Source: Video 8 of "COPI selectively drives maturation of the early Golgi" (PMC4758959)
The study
The authors use live fluorescence microscopy of budding yeast (Saccharomyces cerevisiae) to follow resident Golgi proteins over time, with the COPI coat either working or inactivated by a rapamycin-based anchoring method.

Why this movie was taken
It is a control with functional COPI. Green is GFP-Vrg4, a GDP-mannose transporter used as an early Golgi marker. Red is Kex2-mCherry, a transmembrane processing protease of the late Golgi; its signal is comparatively weak. Blue is scattered light, showing the cell outlines. Live cells on a coverglass-bottom dish were imaged by dual-color 4D confocal microscopy at room temperature. Each frame is an average projection of a deconvolved, bleach-corrected Z-stack; stacks are 2 s apart, for 7 min (clock in min:sec). Top panel: the unedited movie. Bottom panel: the same cells after fluorescence was erased except for the individual structures chosen for tracking. No scale bar in the frames.

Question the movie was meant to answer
How do the green and red signals of individual Golgi structures behave over time, and how do they relate to each other?

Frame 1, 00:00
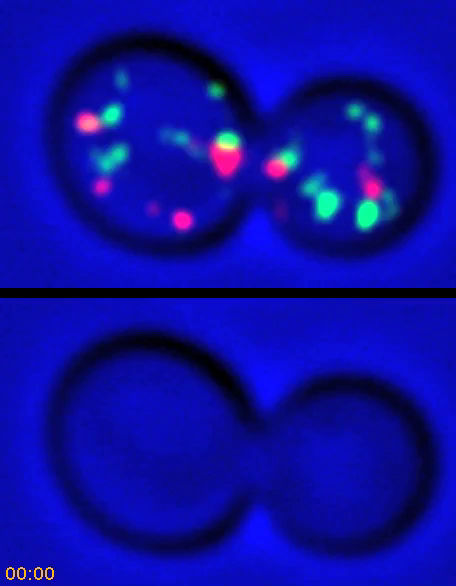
These budding yeast cells, a mother and her large bud still joined at the neck, keep their Golgi as separate cisternae scattered through the cytoplasm instead of in stacks, so each can be followed alone. Early cisternae hold Vrg4, which imports GDP-mannose for building mannan on glycoproteins; late ones hold Kex2, which cleaves precursors such as pro-alpha-factor. Earlier live imaging in yeast showed single cisternae exchanging early residents for late ones, as cisternal maturation predicts. COPI vesicles are thought to help by carrying residents back to younger cisternae. Here COPI works, so the movie sets the normal timing and order of that exchange, against which COPI loss can be judged.

At this moment both cells hold a mixed-age population: most structures carry Vrg4 or Kex2 but not clearly both, which suggests that the two residents share a compartment only briefly. Near the neck, in mother and bud, Vrg4 and Kex2 signals abut and partly overlap. These could be cisternae in transition, but early and late neighbours touching, or lying at different depths in the projection, would look the same. Only time can separate these. The edited panel is still empty, so none of the structures chosen for tracking is visible yet; they probably have still to form or become detectable.

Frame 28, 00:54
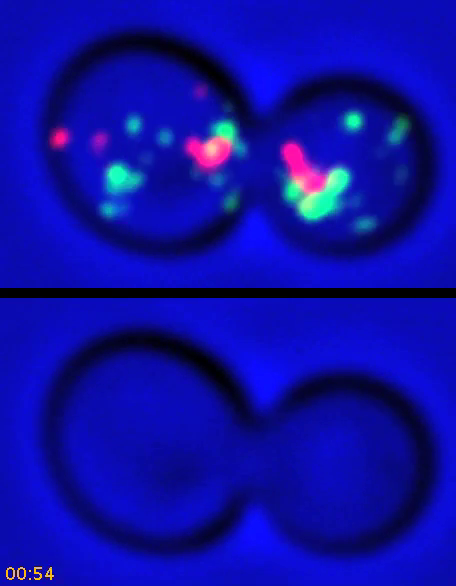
The cisternae are moving and regrouping faster than they visibly change identity. In the bud, scattered early and late cisternae gather into a cluster in under a minute: a Kex2 structure near the neck moves inward and meets bright Vrg4 structures. Their signals overlap strongly at about 36 s, but by 44 s Kex2 sits between two separate Vrg4 bodies, and at 54 s they partly overlap again. Maturation should run one way, from Vrg4 to Kex2, so this reversible overlap probably reflects neighbours touching or crossing in the projection. The pair on the mother side of the neck likewise overlaps, loses its clear Vrg4 partner, then regains one, which weakens the case for a transition there.

Two separate Kex2 structures, low in the mother and at the bud's far side, dim and vanish. They may be late cisternae breaking up into carriers, though I cannot exclude that they moved and merged with others. No tracked cisterna has appeared yet, so the order of exchange remains unshown.

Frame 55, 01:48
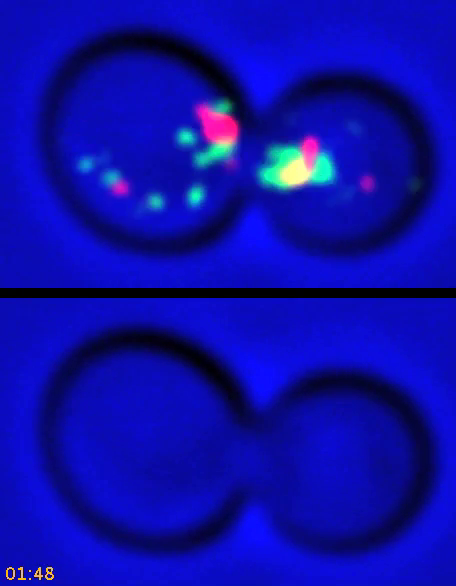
Early and late cisternae beside the neck keep meeting and parting, so the two that look most like maturation cannot be told from crowding. On the mother side, the large Kex2 structure gives way by 1:12 to two small Kex2 bodies, probably a late cisterna breaking up or a cluster separating, while a Vrg4 structure stays beside them. That structure is mostly Vrg4 at 1:20 and overlaps Kex2 strongly at 1:26 and 1:30. At 1:32, however, Vrg4 stands clear again with a separate Kex2 body beside it, and from 1:40 Kex2 dominates there while Vrg4 lies at its edges or next to it. The net order is the one maturation predicts, but an overlap that opens and closes within 2 s points to a Kex2 neighbour moving in.

In the bud, the neck-side Vrg4 structure is almost free of Kex2 at 1:24, overlaps it on and off from 1:26, and carries a broad overlap from 1:44 to 1:48. It could be gaining Kex2, yet cisternae are also regrouping around it, and its earlier overlap at 1:04 was lost by 1:20. With the edited panel still empty, neither candidate is confirmed as a single tracked cisterna.

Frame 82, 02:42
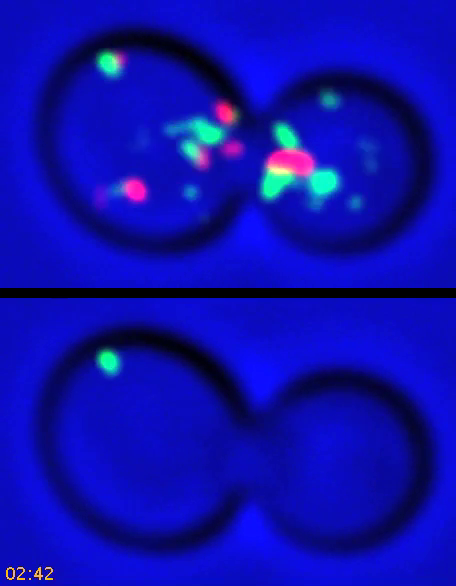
A new early cisterna is assembling at the mother's cortex, away from the neck, and it is the first structure the authors track. In the edited panel it appears as a barely detectable Vrg4 spot at 2:04, stays faint until about 2:20, then gains most of its Vrg4 by 2:28 and is a compact body at 2:42. Because each projection sums a Z-stack, this is more likely real accumulation than drift into focus. The Vrg4 probably arrives in COPI vesicles from older cisternae, perhaps with some newly made protein from the ER. Fusion could also contribute: a small Vrg4 neighbour beside it at 2:24 is no longer separate at 2:28, just as its Vrg4 more than doubles. It shows no Kex2 yet: the Kex2 that touches it at 2:30 and again at 2:42 is left out of the edited panel, so the authors judged it a separate structure.

Near the neck, the mother's large Kex2 body gives way by 2:24 to smaller ones. In the bud, the neck-side Vrg4 structure is again mostly free of Kex2 at 2:06, which weakens it as a maturation candidate.

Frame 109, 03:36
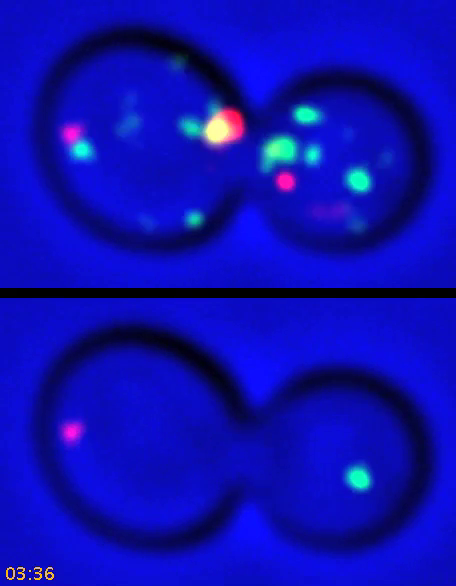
The tracked cisterna in the mother switches from early to late identity, the first single-structure evidence here for maturation. Its Vrg4 is strong until about 3:04, varies and falls to roughly half by 3:14 to 3:18, and is still the main signal at 3:18. Both markers are present at 3:20, and by 3:22 Kex2 is there without visible Vrg4, where it stays to 3:36. Vrg4 thus lasted about 75 s; its decline took some 15 s, but the change in dominant marker only about 4 s. COPI vesicles probably carry Vrg4 away to younger cisternae, while other carriers bring Kex2 from older ones; in yeast, Kex2 recycles with the clathrin adaptors AP-1 and Ent5 [PMC12458367]. One caution is that an untracked Kex2 body and a Vrg4 spot lie close by during the switch. At 3:22 that Kex2 body is still visible apart from the tracked one, which argues against its simply having taken the cisterna's place.

A second tracked cisterna forms in the bud, first detectable at 2:58 and bright with Vrg4 from about 3:20, with no Kex2 yet. This repeats the first one's early phase.

On the mother's side of the neck, Vrg4 and Kex2 overlap broadly from about 3:08. The Kex2 body there was already large at 3:00 with little Vrg4, so a Vrg4 neighbour joining it is more likely than a cisterna in transition.

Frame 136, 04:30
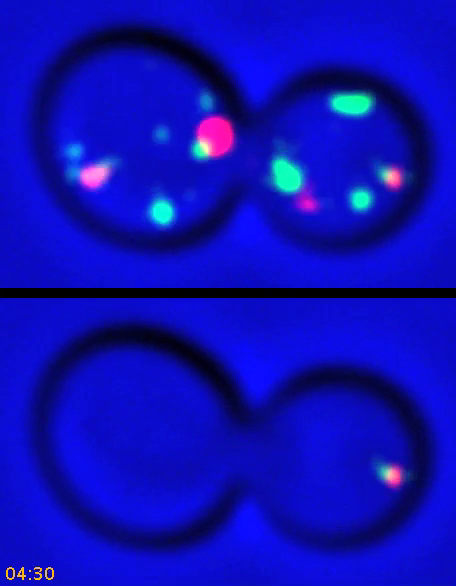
The second tracked cisterna, in the bud, now begins to switch identity in the same order as the first. It carries Vrg4 without visible Kex2 through 4:24; Kex2 first shows at its edge at 4:26 to 4:28, and by 4:30 it holds both, with Vrg4 about half as strong as before. Its early phase thus lasted close to 90 s, and Kex2 arrived within a few seconds. No Kex2 structure touched it at 4:20, so an intruding neighbour is less likely than for the first. The mixed signal probably captures COPI vesicles removing Vrg4 as Kex2 arrives.

The first cisterna completes its life: its Kex2 persists to 4:02 and is gone at 4:04 in both panels, a late phase of about 40 s. It probably broke up into secretory and recycling carriers, though these are not resolved.

An untracked early cisterna grows at the bud's cortex away from the neck, brightening with Vrg4 from about 3:46 to 3:58; Kex2 touches it briefly at 4:00 but does not stay.

Beside the neck, the mother's overlapping structure loses its Vrg4 between 3:42 and 4:18 and becomes a large, almost purely Kex2 body. Its Kex2 was already strong while the overlap lasted, so a Vrg4 neighbour leaving explains this as well as maturation does. A Vrg4 spot abuts it again at 4:30.

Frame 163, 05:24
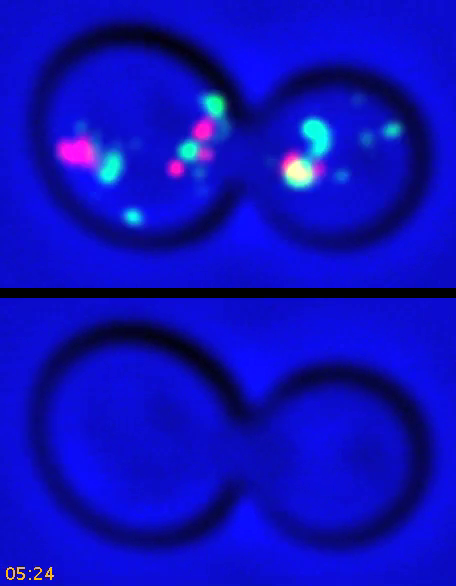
The second tracked cisterna completes its exchange and late phase in the bud, so both tracked structures have now gone from Vrg4 to Kex2 and then disappeared. It carries both markers through 4:38, in changing proportion, and has no detectable Vrg4 by 4:40, so the exchange took about 12 s. It stays rich in Kex2 through 5:12, flickers weakly from 5:14 and is gone at 5:22. Its Kex2 lasted roughly 50 s, and Vrg4 never returned. The fast final loss probably reflects the cisterna breaking up into secretory and recycling carriers, with Kex2 perhaps reused by younger cisternae.

The mother's large Kex2 body beside the neck similarly collapses, mostly between 4:44 and 4:50. Vrg4 bodies then brighten there, probably newer cisternae rather than the old one reverting.

At the bud's cortex away from the neck, an untracked early cisterna seems to follow the same course. It holds only Vrg4 until 4:40, shows both markers in many stacks from 4:42 to 5:04, loses most of its Vrg4 by 5:08 and is chiefly Kex2 by 5:12 to 5:20. This fits maturation in an uncrowded place, but Kex2 drops out of single stacks, as at 4:50 and 5:06, so a Kex2 neighbour touching and leaving is not excluded. The bud's central Vrg4 cluster overlaps Kex2 strongly by 5:24, which could be transition or crowding.

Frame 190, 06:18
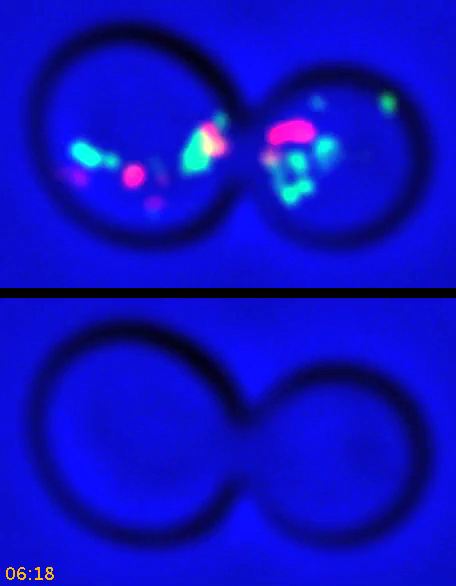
No new cisterna is followed in this interval: the edited panel stays empty, while the untracked Golgi keeps turning over. At the bud's cortex away from the neck, the structure that had turned from Vrg4 to Kex2 stays rich in Kex2 to 5:56, beside a small separate Vrg4 spot, and has lost it by 6:00. Its late phase of about 45 s resembles those of the tracked cisternae, which supports the same order without the authors' tracking.

In the mother, the large late cisterna far from the neck splits at about 5:34. Its larger part moves along the cortex as a smaller body, still strong at 6:04, then falls to faint, scattered Kex2 by 6:08. It gains no visible Vrg4 as it fades, so it probably broke up into carriers, like the tracked cisternae at their end.

The bud's central cluster, which overlapped strongly at 5:24, resolves by 5:42 into a mostly Vrg4 body with Kex2 beside it, favouring crowding over transition. At the mother's side of the neck, overlap at 5:42 likewise separates by 5:52 and returns by 6:08. In the bud, a small Kex2 spot at 6:08 grows over about 10 s into a large, elongated Kex2 body by 6:18. Such growth suggests late cisternae gathering, perhaps with rapid Kex2 delivery; its origin is unresolved.

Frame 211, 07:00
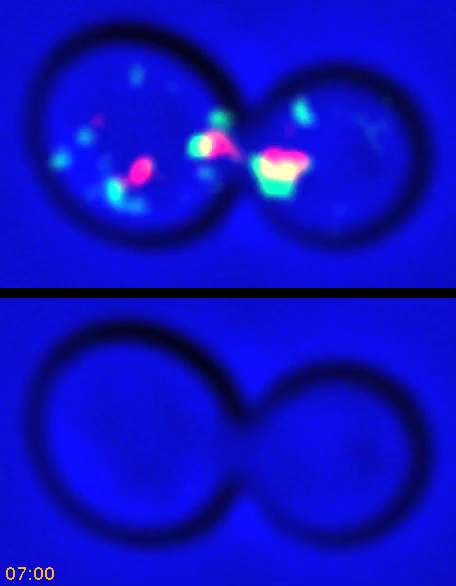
The cisternae keep regrouping to the end of the movie, and both cells still hold early and late ones, so turnover has not depleted either population over seven minutes. In the bud, the large Kex2 body persists from 6:18 to 7:00, so it is not a passing flicker. Scattered Vrg4 structures line up against it by 6:32 and compact beside it by 6:40. The two markers then overlap mainly where they meet, leaving Kex2-only and Vrg4-only sides, which favours adjoining cisternae. By 6:58 to 7:00 the overlap widens from about a third or half to some 70% of the Kex2 area. The bodies may be sliding over each other in projection, but maturation within the clump remains possible. In the mother, early and late structures briefly form a chain toward the neck at 6:32, then separate by 6:40. One late body from it grows into a large, almost pure Kex2 structure by 6:50 and has shrunk again at 7:00, probably late cisternae joining and parting.

No further cisterna is tracked. The firmest evidence is therefore two cisternae that gained Vrg4, exchanged it for Kex2 with little overlap, then lost Kex2. That sets the reference for COPI inactivation, but this control alone cannot show that COPI drives the exchange.

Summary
Yeast Golgi cisternae work as separate compartments whose resident proteins can be replaced over time. Throughout the movie, mother and bud hold both Vrg4-bearing early and Kex2-bearing late cisternae, which move, cluster and separate within seconds. Two tracked cisternae reveal the order. In the mother, one appears with Vrg4 at 2:04, is bright by 2:28, drops to about half by 3:14–3:18, carries both markers at 3:20 and only Kex2 from 3:22, and is gone by 4:04. In the bud, a second appears at 2:58, is bright from about 3:20, mixed from 4:28 to 4:38, free of detectable Vrg4 by 4:40 and gone at 5:22. Each is thus visible for roughly two to two and a half minutes. COPI vesicles probably recycle Vrg4 to younger cisternae while other carriers deliver Kex2; in yeast Kex2 recycles with AP-1 and Ent5 [PMC12458367]. The late cisterna probably ends by breaking into carriers, but no vesicle is resolved. Both populations remain at 7:00, so cisternae turn over without depleting the Golgi.

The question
Individual cisternae gain Vrg4, lose it as Kex2 appears, then lose Kex2; the signals are sequential, with brief overlap. The movie answers this clearly for the two tracked structures. The edited panel shows Vrg4 alone at 2:42 and Kex2 alone from 3:22 for the first, and Vrg4 alone to 4:24, both at 4:30, then Kex2 alone from 4:40 to 5:20 for the second. An untracked structure at the bud's cortex probably repeats the order, from Vrg4 alone before 4:40 to mainly Kex2 after 5:12, lost by 6:00. For the whole Golgi the answer is partial: only two isolated structures were chosen, and crowded ones, such as those beside the neck at 1:48 and 7:00, cannot be followed reliably. As a control, it cannot show that COPI is required.

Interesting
First, the switch is abrupt: the tracked cisternae hold Vrg4 for about 75 and 90 s, yet carry both markers clearly for only about 2 s and 10–12 s. This could mean that recycling is triggered once a cisterna reaches a certain state. I am moderately sure of the speed, but not of the cause. Imaging many cisternae with an Arf1 or Sec7 marker would test it.

Second, the two switches may differ in timing. The first cisterna's Vrg4 has fallen by about half at 3:14–3:18, before Kex2 is more than a trace, whereas the second still holds most of its Vrg4 when Kex2 arrives at 4:28. Vrg4 departure may therefore start before Kex2 arrival in some cisternae, but neither passes through a stage without both markers. Confidence is low, because signals vary from stack to stack, Kex2 is dim and these are two cases. A brighter Kex2 tag and an intermediate-stage marker would help.

Third, early and late cisternae repeatedly cluster beside the neck (1:48, 3:36, 7:00). The area near the neck, about a fifth of the two cells, usually holds 40–80% of each signal, although Vrg4 is more dispersed around 4:00–4:30 and Kex2 around 5:00–5:30. This could favour local exchange of residents or supply growth or septum formation. I am fairly sure of the clustering in this pair, but unsure of its function. Cluster positions could be mapped across the cell cycle and after actin or myosin V disruption, with super-resolution imaging to separate contact from fusion.

